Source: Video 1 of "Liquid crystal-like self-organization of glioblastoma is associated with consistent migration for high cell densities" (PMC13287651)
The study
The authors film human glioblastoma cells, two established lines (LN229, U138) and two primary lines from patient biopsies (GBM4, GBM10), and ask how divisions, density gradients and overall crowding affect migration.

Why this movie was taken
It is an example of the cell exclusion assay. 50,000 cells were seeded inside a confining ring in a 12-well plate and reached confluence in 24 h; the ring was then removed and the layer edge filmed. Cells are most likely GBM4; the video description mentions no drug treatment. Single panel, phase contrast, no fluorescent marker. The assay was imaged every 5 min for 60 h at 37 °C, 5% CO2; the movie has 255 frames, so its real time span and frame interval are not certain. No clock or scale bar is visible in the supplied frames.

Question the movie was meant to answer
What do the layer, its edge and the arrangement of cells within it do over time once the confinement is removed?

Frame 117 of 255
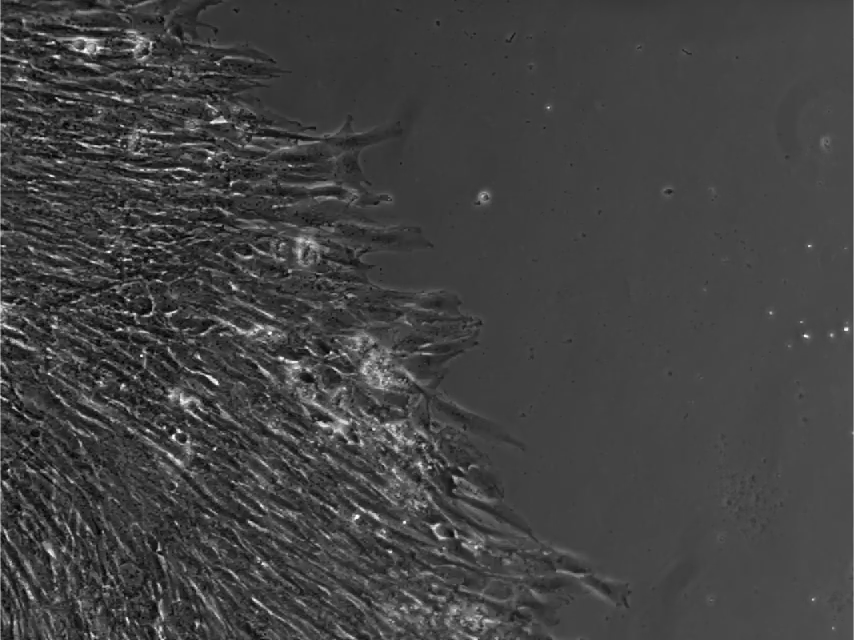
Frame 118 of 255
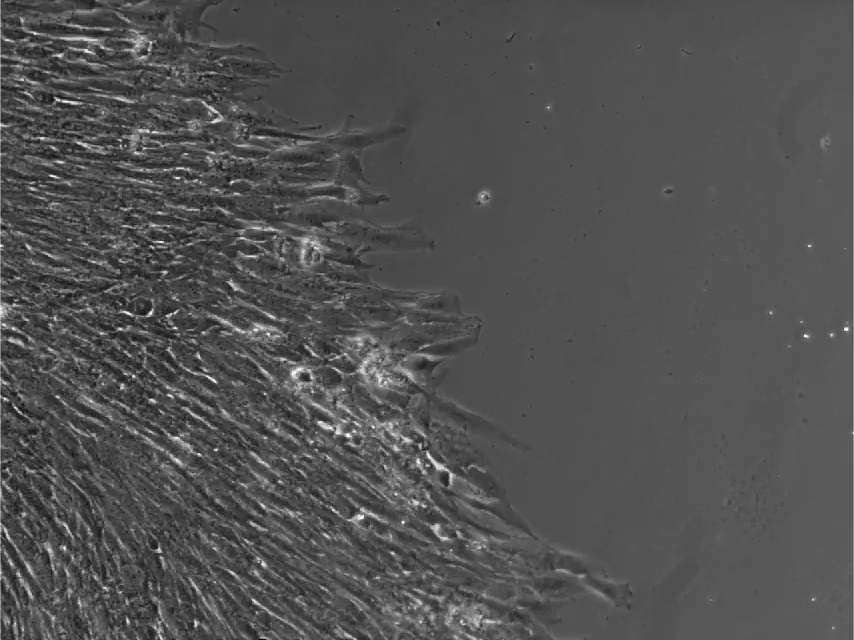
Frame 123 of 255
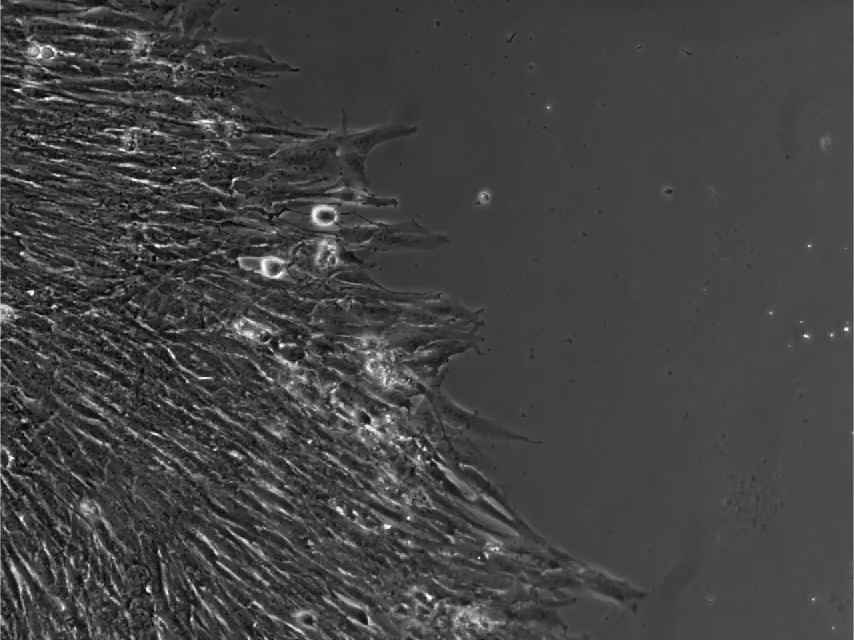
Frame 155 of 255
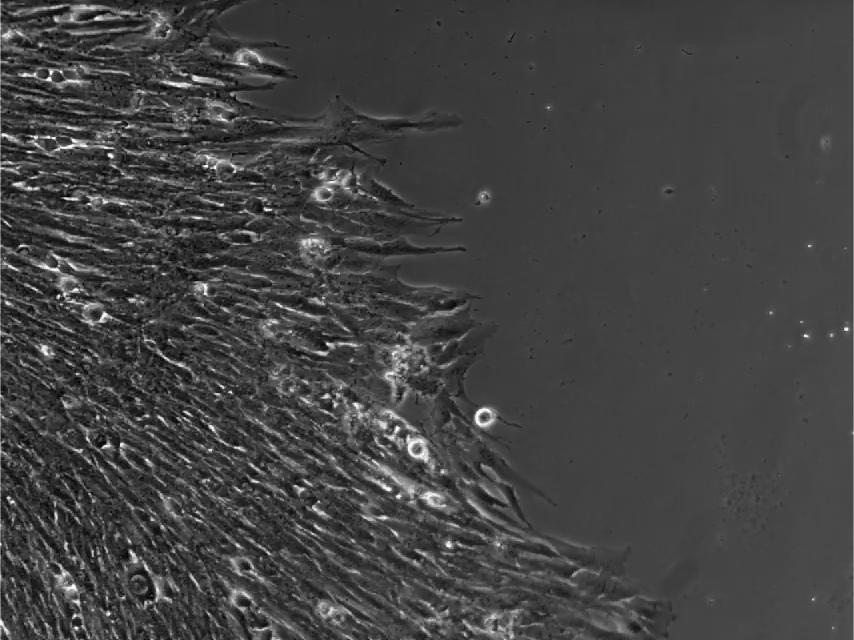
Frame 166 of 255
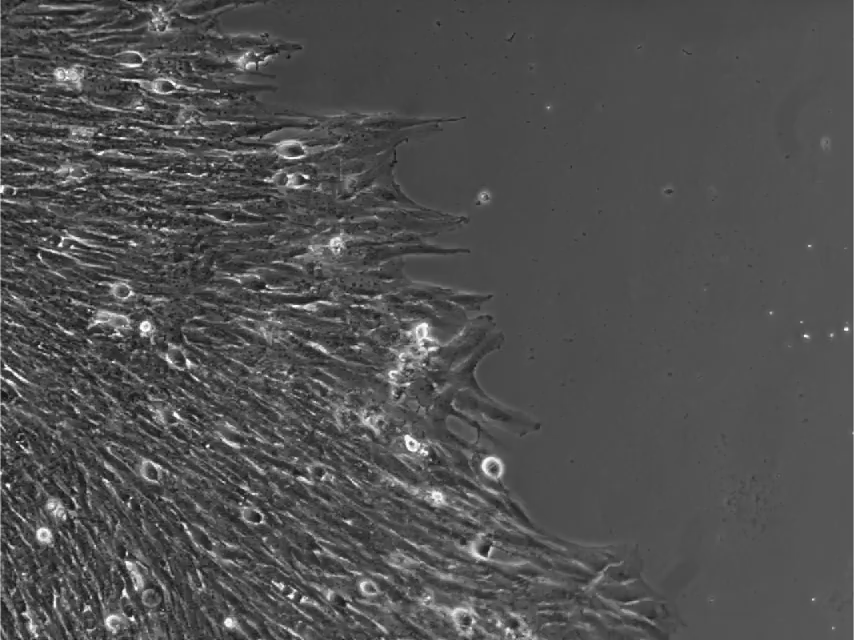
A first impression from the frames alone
Cell rounding comes in episodes, with a peak near frames 161-190 and another rise at the end. Seen: brief roundings are sparse early, become common after about frame 117, peak around 161-190, thin out around 204-229, and rise again behind the upper and upper-middle front by frame 255. Inference: the interval of roughly 80 frames would be close to a day if the file spans 60 h, so seeding, confluence or ring release may have partly synchronised the cell cycle. Relief of crowding could instead release cells held before mitosis. The front also gains area faster after division picks up, but the movie does not show which causes which.

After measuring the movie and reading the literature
A delayed wave of divisions in spreading tumour cells
In one film of a crowded brain tumour cell layer spreading after its barrier is removed, few cells divide for nearly half the film, then divisions rise about six- to sevenfold in one broad wave and fall again; a second rise at the end is not established, and the cause is untested.

In this film a packed, aligned glioblastoma layer, probably GBM4, spreads into empty space after its ring is removed. The first reader saw cell rounding come in episodes. I asked whether the roundings are divisions, whether their rate changes, and whether there is one episode or two. What follows counts one field only.

Most roundings that rise and fall are divisions: a cell draws up into a bright ring, splits in two and respreads. I scored 385 transient rings as shuffled strips without frame numbers, and 220 separate mitoses remained. Their rate per layer area is about 1 (per 1e4 px per 100 frames) to frame 120, reaches 7.8 at frames 166-180, and then falls to 2-3. A constant rate is excluded (chi2 117, 16 df); the peak is at frame 173 (156-184). Rejected candidates show no peak, so imaging changes are not the cause. The first pass missed many brief mitoses, also early ones; correcting for them makes the early layer slow rather than silent, with the peak about six times early and three times the later trough.

The second episode is not established: 38 mitoses in frames 204-230 and 39 in 231-255, equal per area (p=0.91). So the suggested near-daily interval has no support. Nor does the front speed up as division rises; area gain dips during the wave, varies irregularly, and layer speed declines throughout.

The cause is untested. No replicate, ring-left-in-place layer or cycle marker is available. Cells paused by confinement may have re-entered the cycle together and divided after a lag, about 28 h to onset and 41 h to peak if the film spans 60 h. Synchrony set at seeding is a close rival, and a confluent movie with no free edge also shows an uneven ring count. The wave is not edge-first, but few events lie deep. It repeats in 0 of 3 other movies, of apparently other lines, with unclassified counts.

The paper plots divisions in confluent layers, where GBM4 slows steadily. Its supplementary Fig. S7 plots divisions in this assay, but I could not open it. Blocking division matters only after 2000-2200 min, which fits a late wave. The nearest known result is an immediate division pulse after stencil removal in MDCK sheets; serum-woken keratinocytes divide after 25-30 h. Only the long lag, in one glioblastoma field, is left as new.

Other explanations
1. Partial cycle synchrony from seeding or first confluence, independent of ring removal (about 30%). For: seeding 24 h before; small slope bump in confluent LN229 in Fig. 2A; bump and late rise in edge-free MOESM7. Against: the lag is long; the averaged confluent GBM4 curve decelerates without a late wave.
2. Edge-led release of crowding alone (about 10%). For: at frames 161-190 the bands nearer the edge reach 7.9 and 8.1 against 5.4 deep (only 5 events deep). Against: no edge lead at onset.
3. A local or environmental disturbance of this field (about 13%). For: n = 1 field. Against: smooth and broad.
4. Detection artefact, or deaths rather than divisions (about 2%). Against: paired daughters, flat rejected class.
Rising cell number per area could lift the rate but not explain its fall after frame 200.

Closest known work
Nearest, PMC7498264 (passages opened): MDCK sheets released from stencils, FUCCI marker; a division pulse follows release in all tissues. Same: pulse after release. Different: it is immediate, in epithelial cells deliberately still cycling; here it is late, in glioblastoma.
PMC6131553 (passages opened): serum-starved keratinocyte sheets given serum move first (8-16 h) and begin dividing at 25-30 h. Same: a lag of about a day. Different: starvation, no free edge, and a motility burst that is absent here.
PMC11947467 and PMC13494834: only search openings read, not opened; epithelial crowding and release.
Left as new: only the long lag, in one glioblastoma field.

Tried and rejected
Plain ring detector: swamped by edge debris. Second rise: not significant after adding brief mitoses. Front speeding up as division rises: contradicted by area gain and falling layer speed. Edge-first onset: not seen, few deep events. Daily rhythm: untestable with one peak. Repeat in other movies: 0 of 3, but counts unclassified and sampled strips show many false positives. MOESM5 viewed, not counted. Fig. S7 could not be opened.

